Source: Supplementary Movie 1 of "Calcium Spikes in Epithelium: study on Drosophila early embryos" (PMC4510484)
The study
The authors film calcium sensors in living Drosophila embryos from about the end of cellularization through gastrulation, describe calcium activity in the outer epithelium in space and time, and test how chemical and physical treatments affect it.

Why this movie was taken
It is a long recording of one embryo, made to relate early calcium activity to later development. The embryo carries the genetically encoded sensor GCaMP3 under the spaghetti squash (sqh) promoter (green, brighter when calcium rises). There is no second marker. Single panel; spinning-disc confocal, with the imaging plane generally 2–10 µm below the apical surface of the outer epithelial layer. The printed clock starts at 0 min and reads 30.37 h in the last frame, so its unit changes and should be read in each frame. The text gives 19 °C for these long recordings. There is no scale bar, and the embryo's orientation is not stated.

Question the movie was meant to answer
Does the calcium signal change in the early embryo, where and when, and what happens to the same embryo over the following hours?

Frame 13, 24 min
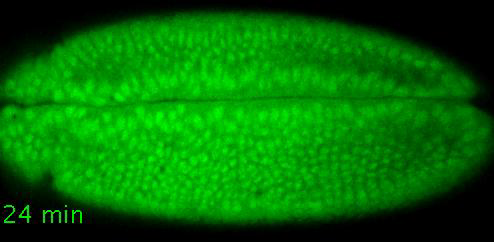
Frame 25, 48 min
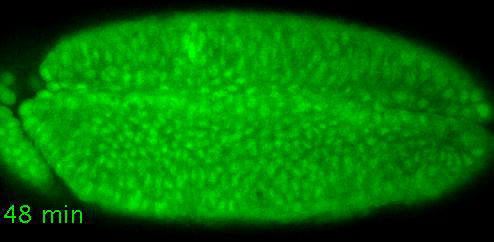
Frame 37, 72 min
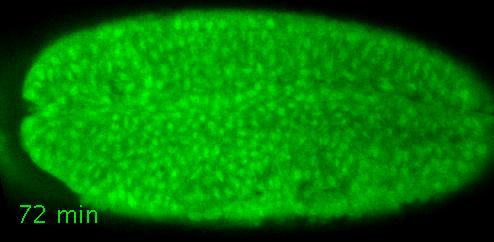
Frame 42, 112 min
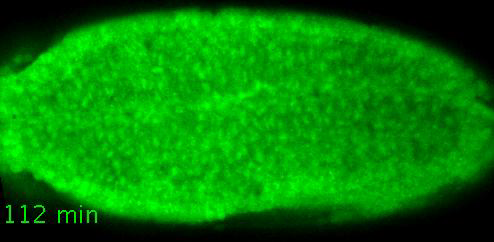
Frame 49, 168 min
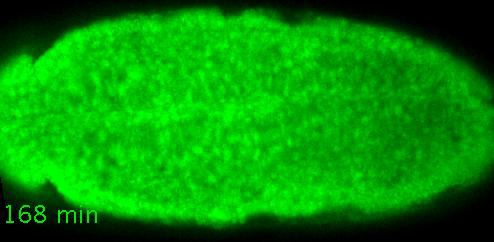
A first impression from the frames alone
One patch of ectoderm fires as a group twice, about 10 min apart, with one or two cells staying bright between surges. Seen in frames: roughly five to ten adjacent cells brighten at 46 min from baseline at 44 min, shrink to one or two bright cells from 48 to 54 min, brighten as a group again at 56 min, and fade by 62 min. The tissue stays continuous. Inference: a persistently active cell may recruit neighbours through gap junctions or a released ligand, or a local weak point or minor injury may trigger the patch repeatedly. Neither the source cell nor spread is resolved at 2 min sampling.

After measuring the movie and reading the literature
A cell patch flashes twice around one cell
In one gastrulating fly embryo, a small patch of surface cells flashes with calcium twice, ten minutes apart, and one cell in it is bright in all four frames taken between; whether that cell causes the second flash was not tested.

What could not be tested comes first. This movie has one frame every two minutes, a saturated display and no second marker, so it cannot show which cell fires first, whether calcium stays high between frames, or whether the cause is coupling, a ligand or damage.

What is seen is firm. In one patch on one flank, brightness relative to the neighbouring tissue jumps from 1.02 to 1.22 at 46 min, sinks to 1.07, jumps to 1.24 at 56 min and returns to 1.01 by 62 min. The flanks do not jump and no frames are repeated. In all four frames between the surges, a cell-sized bright spot sits within the patch and drifts with its neighbour. That is at least six minutes at this sampling.

Several measurements argue against that cell being a driver. It is not bright before the first surge. Another cell is brightest at 58 min. The second surge covers only about half of the first, so partly different cells respond. The embryo's other group flash, by the cleft, leaves no lingering cell.

The other movies give limited support. In Movie 5, at ten seconds per frame, one of six hand-picked sites shows two surges with a lit spot between: the spot nearly goes out, returns, and one frame later the patch fires. But the interval is about 2 min, and the first surge has no visible leader. A second site leaves a lit spot for about 80 s without another surge. Movie 3 has one cell bright for about ten minutes after dim neighbours fade. The long durations come only from movies sampled every two minutes; at ten seconds the spots last little more than a minute. Undersampled short spikes are thus a serious rival.

The paper already holds most of this. It reports 33 of 1084 spikes spreading to 2-10 neighbours, pictures one cell igniting seven, and says spikes often recur at one place. Figure 3D is a projection of this very movie with an arrowhead on a patch at this position. Only the order in time is added. In wing discs, initiator cells that recruit neighbours have been modelled, and waves restart from one region; I found nothing closer in a limited search.

I conclude: a confirmed observation, a new but modest case of a known kind, and an untested mechanism.

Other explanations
1. Recurrent group spikes at a hot site, bright cell not causal (35%). For: recurrence at one place is in the paper; footprints differ by half or more. Against: bright spot lies within both patches; one Movie 5 sequence re-lights first.
2. Minor damage or a dying/extruding cell as trigger (15-20%; can overlap with others). For: the paper's flattening and 1 nl water tests raise spiking. Against: no hole or debris seen, signal back to baseline by 62 min. No death or membrane marker, so not excluded.
3. Core is several short spikes undersampled at 2 min, not sustained calcium (40% for the form of the signal). For: mean GCaMP spike 44 s; in Movie 5, at 10 s, spots last only about 70-80 s and one nearly goes out before re-lighting. Against: bright in 4 of 4 frames.
4. Mitosis or focus shift (3%). Against: sudden onset and loss, steady flanks.
5. Compression or duplicate frames (2%). Saturation hides amplitude but not timing.

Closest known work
PMC4510484 (source, opened) is nearest: same embryo, patch pictured, group spread and same-place recurrence reported. Left as new: only the order in time, two surges ten minutes apart with one cell bright in the frames between.
PMC8601605 (opened, passages): in wing discs, a model with initiator cells that recruit gap-junction-linked standby cells; same idea, later tissue, largely modelled.
PMC5317010 (opened, passages): wing disc waves restart in the same sub-region, and local spikes occur; differs in tissue and scale.
PMC3629559 and PMC4980486 (abstracts only): wound flash in embryo epidermis via gap junctions; injury waves in wing discs. Both deliberate or mechanical, neither this pattern.

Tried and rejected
Automatic event detection gave hundreds of false events from tissue motion in the main movie and Movies 2-3, so I have no unbiased event rate; in Movie 5 it was used only to choose sites, which were then viewed. The six Movie 5 sites are therefore hand-picked. Of them: two leave a lingering spot, one has two surges; the 304-316 streak, the 466-471 patch, the 494-497 pair and the 524-528 cells do not show the two-surge pattern. Still needed and not possible from these files: 1-5 s imaging of this patch, unsaturated data, membrane and death markers, calcium-insensitive control in the same embryo, innexin or IP3-receptor loss.

